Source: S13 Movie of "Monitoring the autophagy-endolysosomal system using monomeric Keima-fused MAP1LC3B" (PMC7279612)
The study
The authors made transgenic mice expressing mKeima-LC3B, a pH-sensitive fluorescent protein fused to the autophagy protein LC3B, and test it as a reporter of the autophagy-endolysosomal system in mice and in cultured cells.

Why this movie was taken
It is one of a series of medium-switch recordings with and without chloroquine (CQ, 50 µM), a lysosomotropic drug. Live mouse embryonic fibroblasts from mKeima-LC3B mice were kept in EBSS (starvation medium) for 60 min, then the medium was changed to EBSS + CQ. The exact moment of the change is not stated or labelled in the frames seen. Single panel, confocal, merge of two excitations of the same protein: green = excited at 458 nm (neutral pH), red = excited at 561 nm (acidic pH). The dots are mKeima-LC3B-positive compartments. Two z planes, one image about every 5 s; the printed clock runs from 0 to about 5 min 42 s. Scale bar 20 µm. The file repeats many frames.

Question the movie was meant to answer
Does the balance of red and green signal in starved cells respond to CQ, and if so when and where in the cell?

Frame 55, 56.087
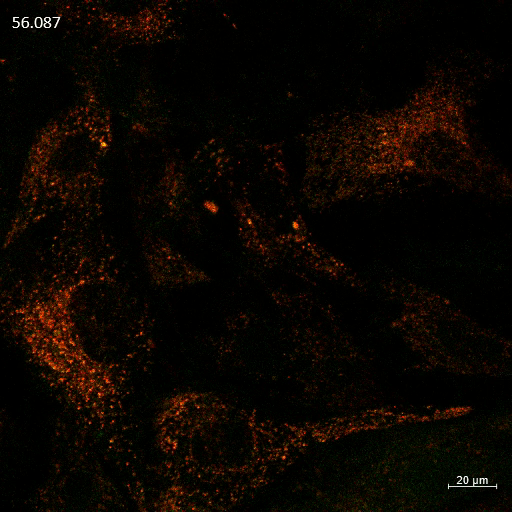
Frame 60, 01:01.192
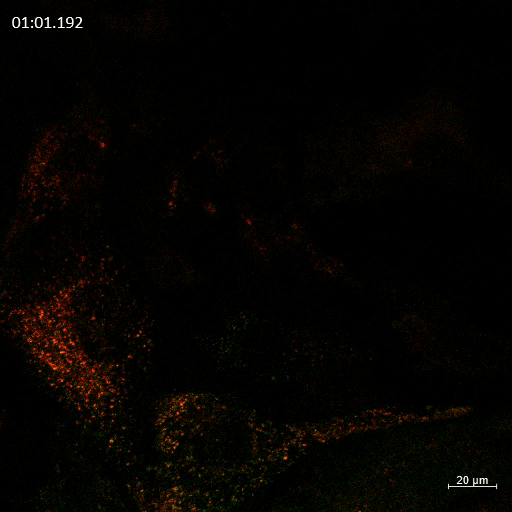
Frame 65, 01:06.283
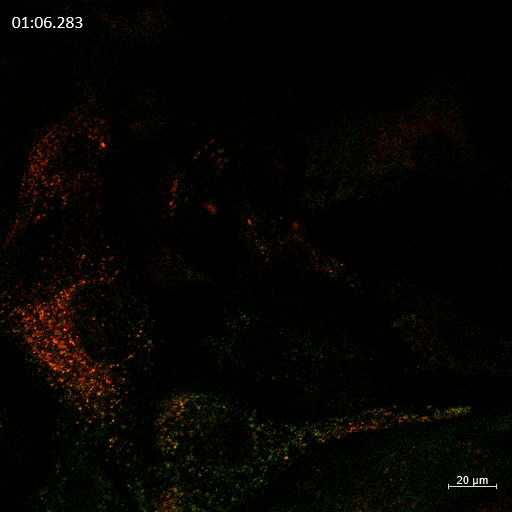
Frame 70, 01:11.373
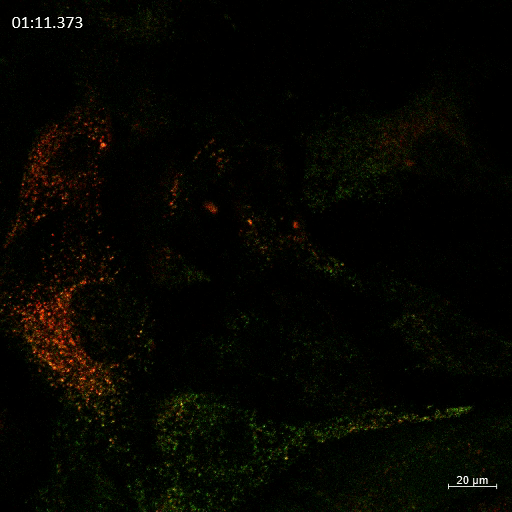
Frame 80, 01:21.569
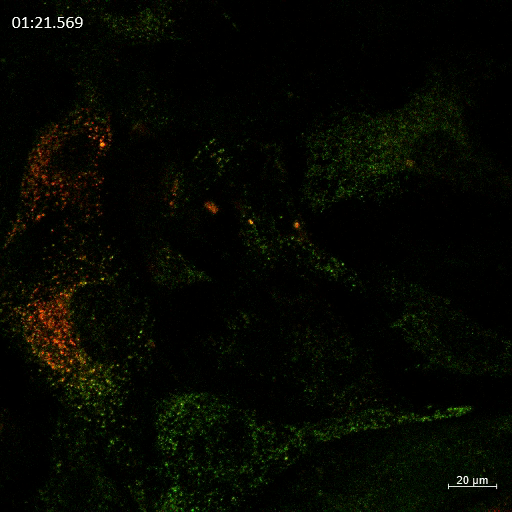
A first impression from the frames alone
Late-switching cells seem to become more purely acid-form just before they alkalinize. Seen: at baseline and at 56 s (frames 1-58) puncta in the left-hand cells carry acid-form signal with a clear neutral-form share. From 01:01 to 01:11 the same populations look more purely 561 nm-excited, and by 01:11 the left-hand cells are bright again and still purer than before. They then pass through mixed to neutral. Established: Keima's 458/561 balance follows pH reversibly, and chloroquine alone should only raise lumenal pH. Inference: either acidity overshoots briefly (a pump or counter-ion response to the exchange, or cytosolic acidification) or the weaker 458 nm signal is lost preferentially during refocusing. The notes describe a similar early acid look for fed cells in the authors' S11 movie, but do not report it here. The recovered brightness at 01:11 makes simple dimming a less complete explanation, although a chromatic focus offset could still produce it.

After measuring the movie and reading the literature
Brief redder flash before chloroquine neutralises vesicles
When starved cells receive chloroquine, dots in one of eight measured cell regions look slightly more acid for two images while the picture dims, a drug-free medium swap gives a shift of similar size, and the authors' own graph already shows the blip.

The first reader saw late-switching cells take on a larger acid-form share just before chloroquine turned them green. What could not be tested comes first: the files hold only a compressed two-colour merge, so raw ratios, z planes and focus cannot be separated, and no inhibitor was used. The cause stays untested.

Seen: in 1 of 8 regions of this movie, the upper-left cell, matched puncta rise to 1.21 [1.11-1.33] of baseline at 01:01 and 1.15 at 01:06, and are back to 0.98 by 01:11. The large left cell, the reader's main example, shows no significant rise as a whole (1.02 [0.98-1.07]); only its upper part reaches 1.09 for one image. The other six regions fall or are level at that image. A few bright central bodies look redder, but the central region as a whole falls. By 01:11 neither left-hand cell is purer than before.

The control movies matter most. In the drug-free EBSS-to-EBSS swap (S2), 4 of 7 regions shift up at the same stage, by 11-17% in the two largest cells, overlapping the main movie's rise; one region goes down. The DMEM-to-DMEM swap (S1) shifts 6-8%. S10 and S12, with chloroquine, show no clear rise. S11, fed cells into EBSS plus chloroquine, rises 30% at full brightness, so the measure can detect real acidification. I infer that the exchange, rather than the drug, produces the small shift (about 65%).

How it does so is open. I first suspected that dimming removes the weak 458 nm signal, and a simulated clip has the right size. Further measurement went against this as a full account: three S2 regions and S10 lose over 40% of brightness with the ratio unchanged, and two regions of the main movie dim with the ratio falling. Conversely, four S2 regions stay 5-9% raised after brightness recovers. A focus offset or a small real effect of fresh medium both remain. With one region of eight, low signal in a single dim cell also remains a serious rival.

The source paper already plots the transient: Fig 9D rises from about 1.4 to about 1.7 before falling to 0.6, over four fields. The text does not comment on it there but names the same shape in Fig 9B a rapid transient acidification, and the authors told reviewers that exchange fluctuations might be laser deflection. Fig 9D's larger size and S10 and S12's lack of a rise count against a single exchange artefact, so I leave 8% for a real extra overshoot. Searches found none described elsewhere.

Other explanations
1. Optical only (about 35%, within the best explanation). For: timing with dimming. Against: points (b) and (c).
2. Real brief acidification by fresh EBSS, no drug needed (about 30%, within the best explanation). For: S2 residual at restored brightness; EBSS acidifies fed cells in seconds (S11; S5 Fig; Fig 8C). Against: cells had 60 min in EBSS; S1 in DMEM also shifts.
3. Chloroquine-specific overshoot (about 10%). For: Fig 9D larger than S2. Against: 7 of 8 regions in this movie show no rise at frame 60, and S10 and S12 show none; but a short event could be missed at 5 s sampling where drug arrives early.
4. One dim cell, not a general event: low-signal bias or a changed optical section (about 25%). For: 1 of 8 regions, brightness 0.37. Against: the interval excludes 1 at two images, and Fig 9D shows a rise in 4 fields.
Bleaching, repeated frames and saturation rejected as sole cause: baseline flat for 45 s, duplicates removed, under 0.02% of pixels saturated.

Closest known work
PMC7279612 (source, opened): nearest. Same reporter, same condition, transient plotted in Fig 9D. Left over here: only the per-region breakdown (1 of 8) and the finding that the no-drug control also shifts; neither is a new biological result.
PMC9819001 (opened, passages): glutamine-derived ammonium raises lysosomal pH, and its removal acidifies lysosomes, also in MEFs; relevant to DMEM to EBSS, not to chloroquine or an EBSS-EBSS swap.
PMC8205096 (opened, passages): ratiometric lysosomal pH probe; chloroquine measured after 5 h; no second-scale transient in the passages read.
PMC9385660 (abstract only): mTORC1 control of V-ATPase assembly.
Five searches returned no title or opening describing acid overshoot before chloroquine alkalinisation.

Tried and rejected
Whole-field ratio: hides the local rise. Re-detected puncta: central bodies went 2.4 to 3.1 but the count fell 147-148 to 37; position-matched, the region falls to 0.73, so that rise is selection. Preferential loss of dim 458 nm signal as a full account: contradicted by dimmed regions with unchanged or lower ratio. Brightness-binned comparison: bins chosen on the same noisy frame are biased, so not decisive. Positive control: S11 gives 1.17 to 1.54 at full brightness. A check returned nothing and was rerun as a check. Raw channels and z planes unavailable.

